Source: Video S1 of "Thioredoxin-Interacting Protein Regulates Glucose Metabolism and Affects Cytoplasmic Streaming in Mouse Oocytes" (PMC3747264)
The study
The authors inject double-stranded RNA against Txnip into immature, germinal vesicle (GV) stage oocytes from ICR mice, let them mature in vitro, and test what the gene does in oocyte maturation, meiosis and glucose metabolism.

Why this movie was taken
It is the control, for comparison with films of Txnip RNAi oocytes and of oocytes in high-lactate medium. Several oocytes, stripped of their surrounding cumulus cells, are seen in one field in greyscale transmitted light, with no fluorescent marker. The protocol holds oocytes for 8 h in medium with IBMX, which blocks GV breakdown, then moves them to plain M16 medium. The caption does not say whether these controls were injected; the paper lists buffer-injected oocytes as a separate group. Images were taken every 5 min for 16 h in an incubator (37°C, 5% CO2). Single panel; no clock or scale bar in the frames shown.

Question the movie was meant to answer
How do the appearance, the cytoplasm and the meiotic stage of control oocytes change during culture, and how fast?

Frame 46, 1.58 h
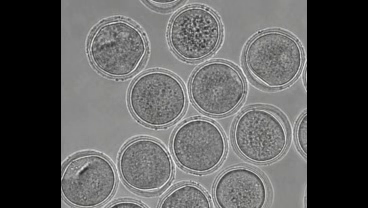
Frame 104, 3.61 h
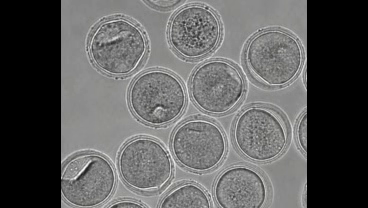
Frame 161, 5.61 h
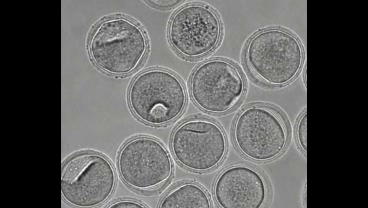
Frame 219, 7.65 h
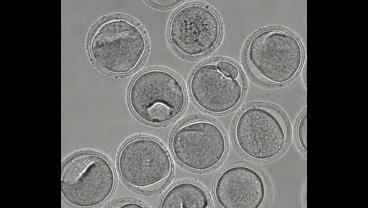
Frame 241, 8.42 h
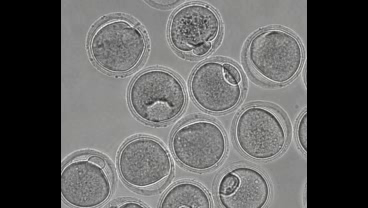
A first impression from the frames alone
Straight facets and corners suggest oocytes shrinking while still stuck to the zona, then releasing around anaphase. Frames: from about 1 h several oocytes gain straight faces meeting at corners. The upper-left one looks almost polygonal by 6.8 h, and the corners still touch or nearly touch the zona. The faces largely disappear around polar body extrusion. By eye on the close-up, the right-hand central oocyte is roughly 5% narrower by 6.8 to 7.75 h than at the start (rough reading). Established: GV oocytes adhere to the zona, and this attachment is lost during maturation as independent volume control by glycine transport begins. Inference: a cortex pulling away between remaining adhesion points would give flat facets. This competes with the low-tension fold explanation in the notes and predicts that facet loss marks the last detachment rather than a rise in tension.

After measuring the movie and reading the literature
Shrinking mouse eggs round up at polar-body release
In the control film all nine tracked mouse eggs shrank slightly in outline inside a coat of nearly constant size and most took on fixed flat faces or folds, and in five of the nine these clearly vanished within minutes of that egg budding off its own polar body; whether the egg was truly stuck to its coat was not tested.

The tests that would show cause (zona-free oocytes, 3D membrane and zona labels, changed osmolarity, metaphase-I arrest) could not be run on these films. What follows is shape and timing; adhesion is inference.

A GV mouse oocyte is reported to be tightly attached to the rigid zona, which sets its size. In the control film, gaps open from about 1-2 h at particular places, and the surface facing them goes flat. By eye 8 of 9 tracked oocytes have flat faces or face-on folds (that folds are facets seen face-on is inference). Outline area is down 1-8% in 9 of 9 by 7.4 h, with the zona constant in the six best measured. Faces move inward by 2.5-5.2 px in five oocytes, while about half or more of the perimeter stays within 1 px of its start; all eight measured corners, in four oocytes, moved under 2 px. The pattern stays put for hours.

It then changes abruptly. In 6 of 9 oocytes the outline shifts by 2 px rms or more, against 0.3-0.5 px in the preceding 1.75 h. In 5 of 9 (UR, UL, CR, CL, BL) faces or folds clearly disappear within one to three acquisitions of that cell's own polar body. The late divider UR keeps its face about 3 h longer than most, so timing follows the cell.

Measurements that cut the other way. The gap did not close in RC or C and hardly in LN. The contour may cut out the polar body, which inflates the jumps; surface withdrawal too broad for that is clear only in UR. UL is strongly polygonal yet loses under 1% of its area. High-lactate oocytes form faces too (3 of 8) and lose them slowly with no polar body seen, so release need not require extrusion. RNAi oocytes show none clearly.

Reading. Shrinkage with remaining contacts explains fixed gaps best, but a soft cortex is needed as well: tension is reported to fall 30-fold in meiosis I, and softened oocytes hold odd shapes. Facet loss as detachment rather than tension rise is not established; in UR the bulge precedes rounding, which leans toward contraction first.

In print. The passages and figures examined in the source paper (Figs 3 and 8) do not report it. Attachment and release and the size decrease are known. What remains is modest: faces lasting through metaphase I and going at the own polar-body time in 5 of 9 oocytes of one film.

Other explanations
1. Low cortical tension without adhesion (about 20%). For: 30-fold tension drop; extra-soft oocytes show stable deformations and 9.45% less volume; UL facets with almost no area loss. Against: gaps stay at fixed angles and the rest of the outline stays within 1 px. A limp cell resting still is not excluded.
2. Tension rise or contraction at anaphase as the cause of facet loss; compatible with the best explanation. For: timing in 5 of 9, and in UR the bulge is visible at f320 before rounding at f322-326. Against: slow loss in S3 with no polar body seen. The reader's prediction 'detachment rather than a rise in tension' is undecided.
3. Evaporation or osmotic shrinkage as main cause of area loss (about 10%). For: several S3 oocytes shrink too (f about 12%). Against: S2 shows no consistent shrinkage, but is noisy. Osmolarity not reported in passages read.
4. Focus, drift or tracking artefact (<3% for facets, which are visible by eye). But the sizes of the release jumps are partly tracking of the polar-body site.
5. Squeezing by neighbours (<5%): zonae stay round.
6. Polar-body or spindle-side flattening. Facets lie away from the polar body in UR and UL; they are near or beside it in CR, RC and LN, so this can contribute there.

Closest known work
Nearest: PMC5429605 (Richard & Baltz 2017, opened). Same: GV oocyte size set by tight attachment to the rigid zona, released shortly after ovulation is triggered. Differs: no facets and no link to polar-body extrusion in the passages read. It is the oocyte-zona account that the finding rests on; Tartia 2009, cited in PMC10604916, was not read.
PMC9377708 (Letort 2022, opened): size falls after NEBD, zona thickness constant. Differs: no facets in passages read.
PMC7125192 (Bennabi 2020, opened): extra-soft oocytes show stable deformations and lower volume; engineered softness.
PMC4725770 (Chaigne 2016, opened): 30-fold tension drop in meiosis I; a 2-fold rise rounds deformed zygotes.
PMC10604916 (opened): GLYT1 activates in maturation; no shape data.
PMC6168559 (search result only): Cdk1 inactivation and membrane protrusion.
Left as new: only that fixed flat faces last through metaphase I and go at the own polar-body time in 5 of 9 oocytes of one film.

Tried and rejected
First contour run jumped to the zona in TC and CR; range narrowed and rerun. Automated largest jump for LN (f337) came after its polar body; its time was reset by eye to f268, so LN does not count as clear. BL is cut by the frame edge: its contour fails after 8.4 h, so only the by-eye fold loss is counted. TC's jump may be just the polar body; C's is small. Post-release area is not read as volume. S3 tracking gave spurious jumps (a 1.14 px at 14.7 h, d 1.17 px at 3.0 h), so S3 facets are by eye. An earlier draft put LN's facet away from its polar body; it is beside it.

